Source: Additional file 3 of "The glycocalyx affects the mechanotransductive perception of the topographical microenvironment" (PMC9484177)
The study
The authors culture neuron-like rat PC12 cells on flat zirconia or on nanostructured zirconia (ns-Zr15, roughness 15 nm), with their native glycocalyx (the sugar coat on the cell surface) or after digesting it with an enzyme cocktail, and examine adhesion, force and actin movement.

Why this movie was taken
It is one of a set measuring actin movement in lamellipodial zones of live cells. Cells expressed LifeAct-mCherry, which labels actin filaments, and were filmed by confocal microscopy for 2 min. The movie shows not the fluorescence but a flow map computed by particle image velocimetry and smoothed in space and time. Colour gives flow speed (stated scale 0–2 µm/min; presumably blue slow, red fast); arrows presumably give local direction; black is outside the segmented cell. Single panel, 19 frames, 6 s apart, clock 0 to 108 s. Scale bar 5 µm. Which substrate and glycocalyx condition this file shows is not stated.

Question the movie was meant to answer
How fast and in which direction does actin move in this part of the cell, and how does this vary over space and time?

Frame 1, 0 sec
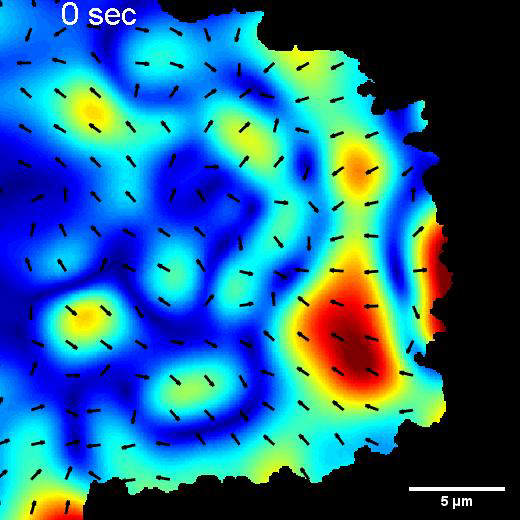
This is the spread margin of a PC12 cell, where actin filaments polymerise against the membrane while myosin II contraction and membrane resistance normally drive the network rearward, to be disassembled and recycled. Adhesions can act as a clutch: when integrins couple actin to the substrate, flow slows and its force becomes traction; in spreading fibroblasts, new adhesions locally switch fast flow to slow [PMC2535565]. Nanoscale roughness and the glycocalyx could both alter that coupling, so flow speed is an indirect readout of it; this file's condition is unknown.

At the start, actin behind the free edge moves mostly inward, as expected for retrograde flow, but very unevenly. The fastest large domain is centred about 3 µm behind the nearest edge, near the top of the 2 µm/min scale, while neighbouring peripheral actin moves at intermediate speed. Weak local clutch engagement or strong myosin pulling could explain it; the map cannot separate them. At the outermost rim beside it, a narrow strip moves fast outward, separated by a nearly still band where flow diverges. This may be a protruding edge, though velocimetry is least reliable at the mask boundary. Deeper in, actin is mostly slow, with small patches pointing in different directions, some opposing the inward stream, so the network there is not moving as one sheet.

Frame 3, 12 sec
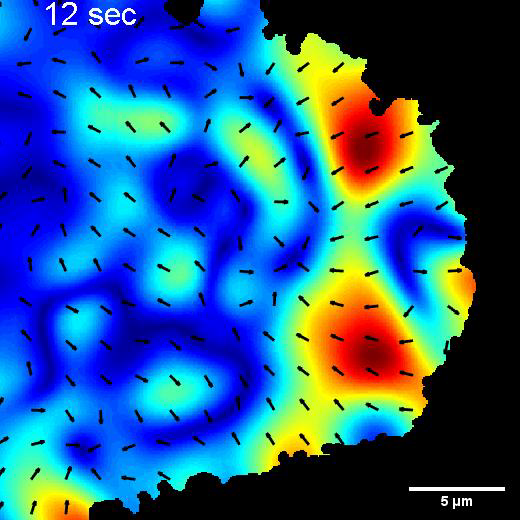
The peripheral actin is speeding up in one stretch and losing its outward motion in another, so the margin is not driven as one unit. In the upper part of the margin, a modest inward-flowing domain accelerates to near 2 µm/min without changing direction, and slow actin at the rim beside it joins the inward stream. The edge there also moves out, so filament assembly must outpace the retrograde flow if the outline follows the membrane. Faster assembly, stronger myosin pulling or a loosened clutch could each raise the flow.

The neighbouring outward-moving rim slows and shrinks while its boundary advances about 1 µm, faster than the mapped flow. Its outward vectors may therefore partly reflect new actin appearing at the front, not sliding of the existing network. Near the lower corner the margin pulls back, while the large fast domain behind it stays in place and now reaches the rim. Deeper in, the patch opposing the inward stream weakens, but the slow, mixed-direction pattern persists.

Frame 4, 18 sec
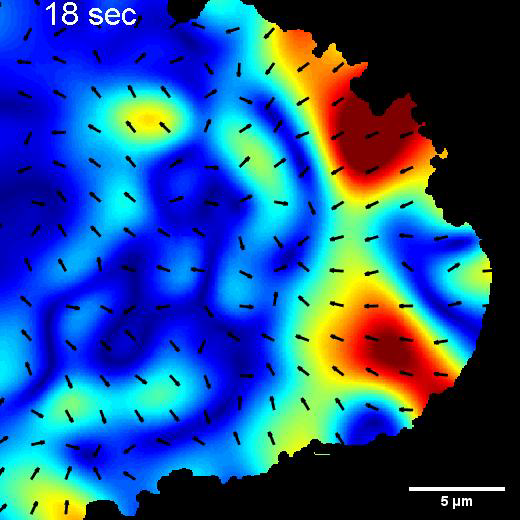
The margin now splits into a retracting upper stretch and an advancing central-to-lower stretch, and inward actin flow strengthens near both. In the upper stretch, the inward domain enlarges to the rim and reaches the top of the scale, so its peak may exceed 2 µm/min. The edge just below its peak, which had been moving out, pulls back about 1 µm. Assembly there may have dropped below the flow, perhaps with more myosin pulling or a slipping clutch, but the retraction outpaces the mapped flow, so a ruffle folding back or a shift in the segmented outline could contribute.

Next to it the rim advances about 1 µm, and 1.5 µm farther down, where the margin had pulled back. Yet the outward flow slows and shrinks, and actin along its inner and lower sides turns inward. This strengthens the view that the edge advances by adding new actin, not by sliding the network forward. Deeper actin stays slow and disordered, apart from one small patch that speeds up.

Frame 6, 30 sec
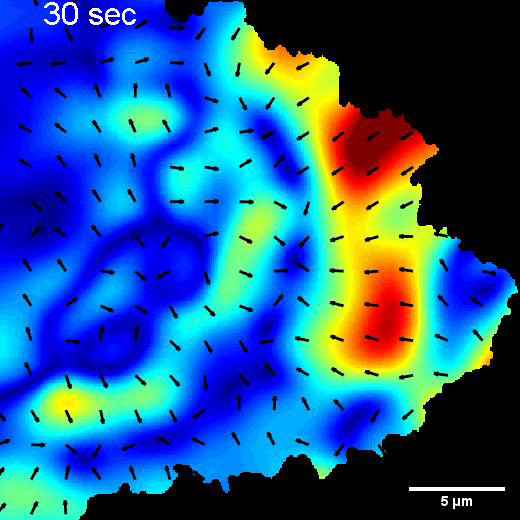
The margin's outward actin motion has almost died out, yet its tip still advances by at least 1.4 µm, reaching the border of the imaged field, so its true end may be cut off. Protrusion there is again better explained by new filament assembly than by forward sliding. Actin in this tip is now slow and mostly turned inward. A network held by engaged adhesions would let assembly push the membrane rather than feed retrograde flow, but no adhesions are visible.

The upper stretch keeps retracting where inward flow stays at the top of the scale, fitting poor coupling or strong pulling, though its blocky outline makes distances uncertain. The lower fast domain slows slightly, loses its link to the rim after a brief burst there, and lengthens parallel to the margin, linking with the upper domain as a more continuous inward band.

Deeper actin is less disordered than I described: an arc strengthens to about 1 µm/min, moving outward to meet the inward stream at a slow seam. Filaments probably compress or disassemble there, though a travelling assembly wave could mimic the outward motion.

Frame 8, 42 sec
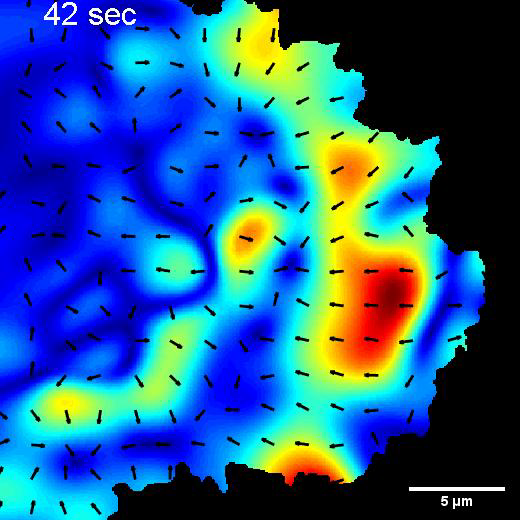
The fastest actin flow shifts from the upper margin to the central stretch. The upper inward domain falls below the top of the scale and its peak moves about 1.5 µm inward, while the edge just above it re-extends by a bit over 1 µm, fitting a renewed balance in favour of assembly. The lower domain recovers to near 2 µm/min, so its earlier slowing was only a brief dip.

The tip now withdraws by at least 1.7 µm, although its actin is slow and in places turns weakly outward again. Rearward sliding cannot account for that, so the thin protrusion probably disassembled or lifted out of the confocal plane. This also weakens the idea of a stably anchored tip. On the lower margin, a new burst nears 2 µm/min, running mostly along the edge.

Deeper in, the outward arc concentrates into a compact patch near 1.5 µm/min, with an opposing inward patch growing behind it. Actin diverges between them, suggesting local assembly or two contractile centres pulling the network apart.

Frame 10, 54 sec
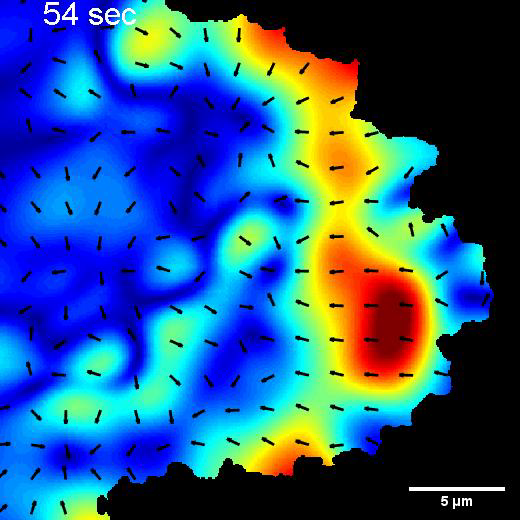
The actin network is running as a continuous retrograde stream along the margin, and its fastest zone strengthens. The core of the central domain, at or above 2 µm/min, widens over 12 s but stays almost in place. That interval alone proves little, since actin travels only about 0.4 µm in it; but since the start, actin at this speed would have gone nearly 2 µm inward, while the domain has instead shifted about 1 µm toward the edge. Filaments therefore pass through a lasting zone, probably sustained by myosin pulling or weak adhesion. Flow slows toward the interior, where the network presumably compresses or disassembles.

The upper rim accelerates to about 1.7 µm/min and joins this stream, while part of its edge moves out about 1 µm, suggesting faster assembly. Outward motion at the tip gives way to along-edge and inward motion. Just below it, the edge withdraws about 1–1.5 µm, again too far for flow alone. The lower burst peaks, then fades as its edge retracts.

Deeper in, the two diverging patches weaken together, favouring a shared, transient cause such as a local assembly burst, though not proving it. A similar diverging pair strengthens nearer the upper margin.

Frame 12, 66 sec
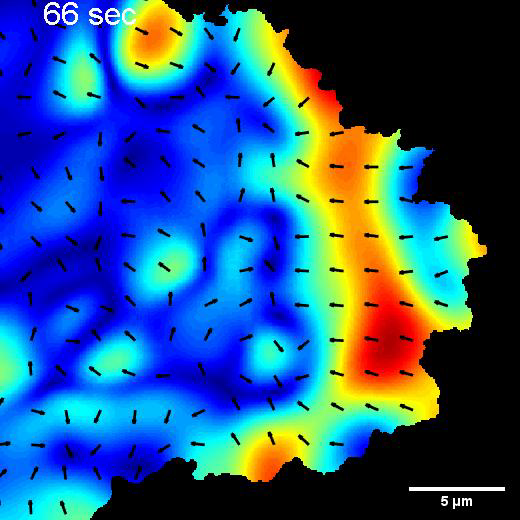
The actin network now moves inward almost everywhere along the outer margin, so retrograde flow is at least as coordinated as at its best earlier moments. The slower neck between the upper and central domains speeds up to about 1.5 µm/min, while the central core eases slightly, as if pull is shared more evenly through a crosslinked network. Tip actin, previously slow and mixed in direction, joins the stream unevenly: the apex reaches about 1.3 µm/min, but a band 2–3 µm behind it moves at only about 0.7. The network must therefore compress or lose filaments on its way into that band and stretch or gain filaments on leaving it; adhesions holding the band would fit.

The edge remains local in its behaviour. The upper corner withdraws about 2 µm, again beyond what flow explains, whereas the edge below the central core advances about 1 µm despite faster inward flow, implying vigorous assembly. The lower burst persists, turning more inward.

Deeper in, the outward patch and arc fade while the inward patch strengthens, weakening the shared-cause idea. The pair near the upper margin still strengthens together.

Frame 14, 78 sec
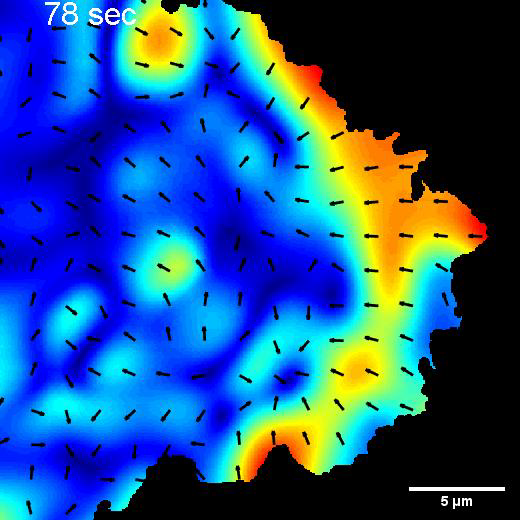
Fast retrograde flow shifts from the central core to the tip and the upper rim. Within 6 s the core drops from near 2 µm/min to about 1.6, then keeps fading as its peak moves about 2 µm inward. Meanwhile apical actin accelerates from about 1.3 to 1.8 µm/min, and the slow band behind it rises from about 0.7 to 1.1. These opposite changes argue for local control, such as clutches slipping at the tip while grip increases or myosin pull falls at the core, rather than a cell-wide change.

The apex does not retreat despite the faster flow, and the tip's upper flank moves out by roughly 0.6 µm, so filament assembly there probably outpaces the flow. The earlier sign of a restrained tip is fading. On the tip's lower flank, actin slows and the edge withdraws by about the same distance, so the tip shifts sideways as well as speeding up. The lower burst strengthens as its edge indents by almost 1 µm.

Behind the core, slow actin reaches about 2 µm farther outward, narrowing the stream. The pair near the upper margin now weakens, its inward partner most, while the deeper inward patch persists.

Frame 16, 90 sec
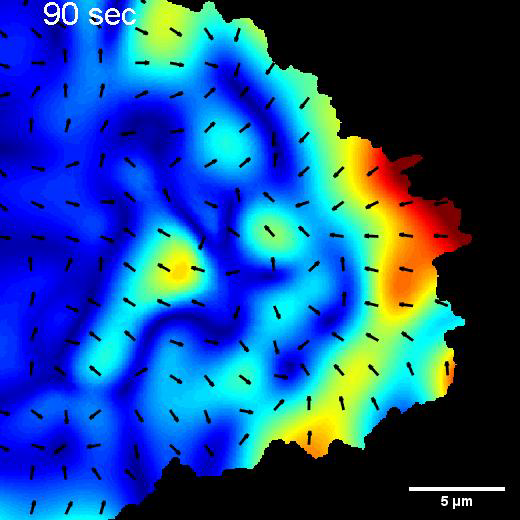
The actin network at the tip is now retracting: its inward flow reaches the top of the scale, and the fast zone spreads along the neighbouring rim. The apex withdraws about 0.8 µm in 12 s, roughly twice what 2 µm/min would carry it, so any balance with assembly inferred at 78 sec did not last. Flow may exceed the scale, or the thin edge may also be disassembling or folding back.

Flow eases at the upper rim to near 1 µm/min and at the lower burst to about 1.5, while the central zone below the tip recovers slightly, again favouring local control. On the lower flank the edge advances about 1.5 µm, yet rim actin there runs along the edge. New assembly or a ruffle fits better than forward sliding.

Deeper in, the inward patch strengthens and lengthens, a second appears nearer the margin, and actin behind the lower margin turns outward. An outward arc again meets the inward stream at a slow seam, suggesting that compression or disassembly zones can re-form.

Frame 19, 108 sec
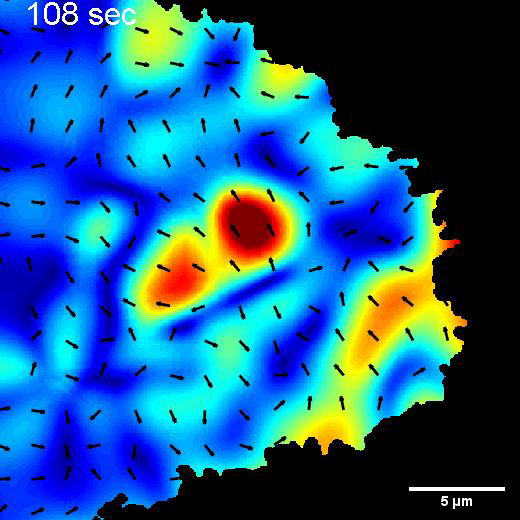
The fastest actin flow has moved from the tip to the cell interior. About 10 µm behind the tip, the inward patch nearest the margin accelerates from 1 to at least 2 µm/min. Actin at this same site ran outward at about 1.5 µm/min at 42 sec, so its direction has reversed, through near standstill at about 78 sec. Its deeper neighbour rises to about 1.7, and the two join into one inward-moving band. Actin travels only about 0.6 µm in this interval, so the tip's fast network did not arrive here. A local contractile centre pulling loosely held actin, now from the other side, is more likely, although a moving actin-rich focus or ruffle could look the same.

Meanwhile retrograde flow weakens along the outer margin, where mean inward speed halves from about 0.6 to 0.3 µm/min. The tip's stream collapses from its inner side outward, leaving almost still actin behind a thin moving rim. Spent contraction or re-engaged adhesions could explain this, but the central zone below keeps flowing near 1.5 µm/min, again favouring local control. The apex withdraws about 0.4 µm by 96 sec; after that the outline hardly updates, so stillness of the edge is not evidence of a stable membrane.

Between the still zone and the new patch the network must stretch or gain filaments. Across a slow seam, actin moves away on both sides, yet its outward-moving side barely changes while the inward patches surge, further weakening the shared-cause idea.

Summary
In the spread margin of this PC12 cell, assembly normally pushes the membrane while myosin pull and membrane resistance drive actin rearward; adhesions can slow that flow and turn its force into traction. Only the resulting motion is mapped here. At 0 s, mostly inward peripheral flow was patchy, fastest a few micrometres behind the margin, with a fast outward rim strip. By 18 s the upper margin surged inward and retracted while the tip advanced and its outward flow weakened. By 54–66 s the fast domains had linked into a continuous retrograde stream. It then redistributed: the central core faded at 78 s as tip flow rose, and the tip retracted by 90 s. By 108 s most of the tip stream had collapsed and inward flow along the margin had weakened, while two deep patches surged inward and merged, one at a site where actin had run outward at 42 s. Opposite changes in neighbouring regions suggest local control, probably by varying adhesion, contraction and assembly, rather than a cell-wide switch.

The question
The movie answers this partly. Peripheral actin moves mainly inward; its fast domains run at 1–2 µm/min, with peaks at or above the scale limit (0, 18, 54 s), but only about a fifth to three-fifths of positions within 5 µm of the outer margin exceed 1 µm/min inward at any moment. Deeper actin is usually below 1 µm/min and mixed in direction, with patches near 1.5 and, at 108 s, at least 2 µm/min. Fast zones last tens of seconds; inward flow is most consistent at 66 s, nearly matched at 36 s, and weakest at the end. Saturation hides the highest speeds and edge vectors are uncertain. Smoothing blurs boundaries and timing: a related method averaged over 25 s [PMC4398973], so changes within 6 s are poorly resolved. One cell of unknown condition cannot show effects of roughness or glycocalyx.

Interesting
1. Actin at a deep site reverses from outward (1.5 µm/min at 42 s) to inward (at least 2 µm/min by 108 s), beside a seam from which actin moves away on both sides. This could be a contractile pulse, as described in other adherent cells [PMC13646499]; a ruffle or moving actin focus could mimic it. Confidence is high for the mapped reversal, low to moderate for its cause. Image myosin light chain and a RhoA sensor with actin speckles, and inhibit ROCK.

2. Edge movement and actin flow are largely uncoupled: the tip advances by 18 s as outward flow weakens, several retractions outpace the mapped flow, and along the outer margin edge speed barely correlates with local flow (r about −0.2). Local assembly, disassembly or folding could explain this. I am fairly confident of the mismatch, less of its cause, because the outline is irregular and the flow is smoothed. Add a membrane marker, z-stacks and Arp2/3 inhibition.

3. The central core and tip change oppositely around 78 s, possibly through local clutch slipping and gripping. In another study, PC12 cells formed many focal adhesions on flat zirconia but almost none on ns-Zr15 [PMC4784317], so the substrate matters for this reading. Confidence is moderate for local control, low for clutches. Combine paxillin imaging with traction force microscopy, then compare substrates and glycocalyx states.

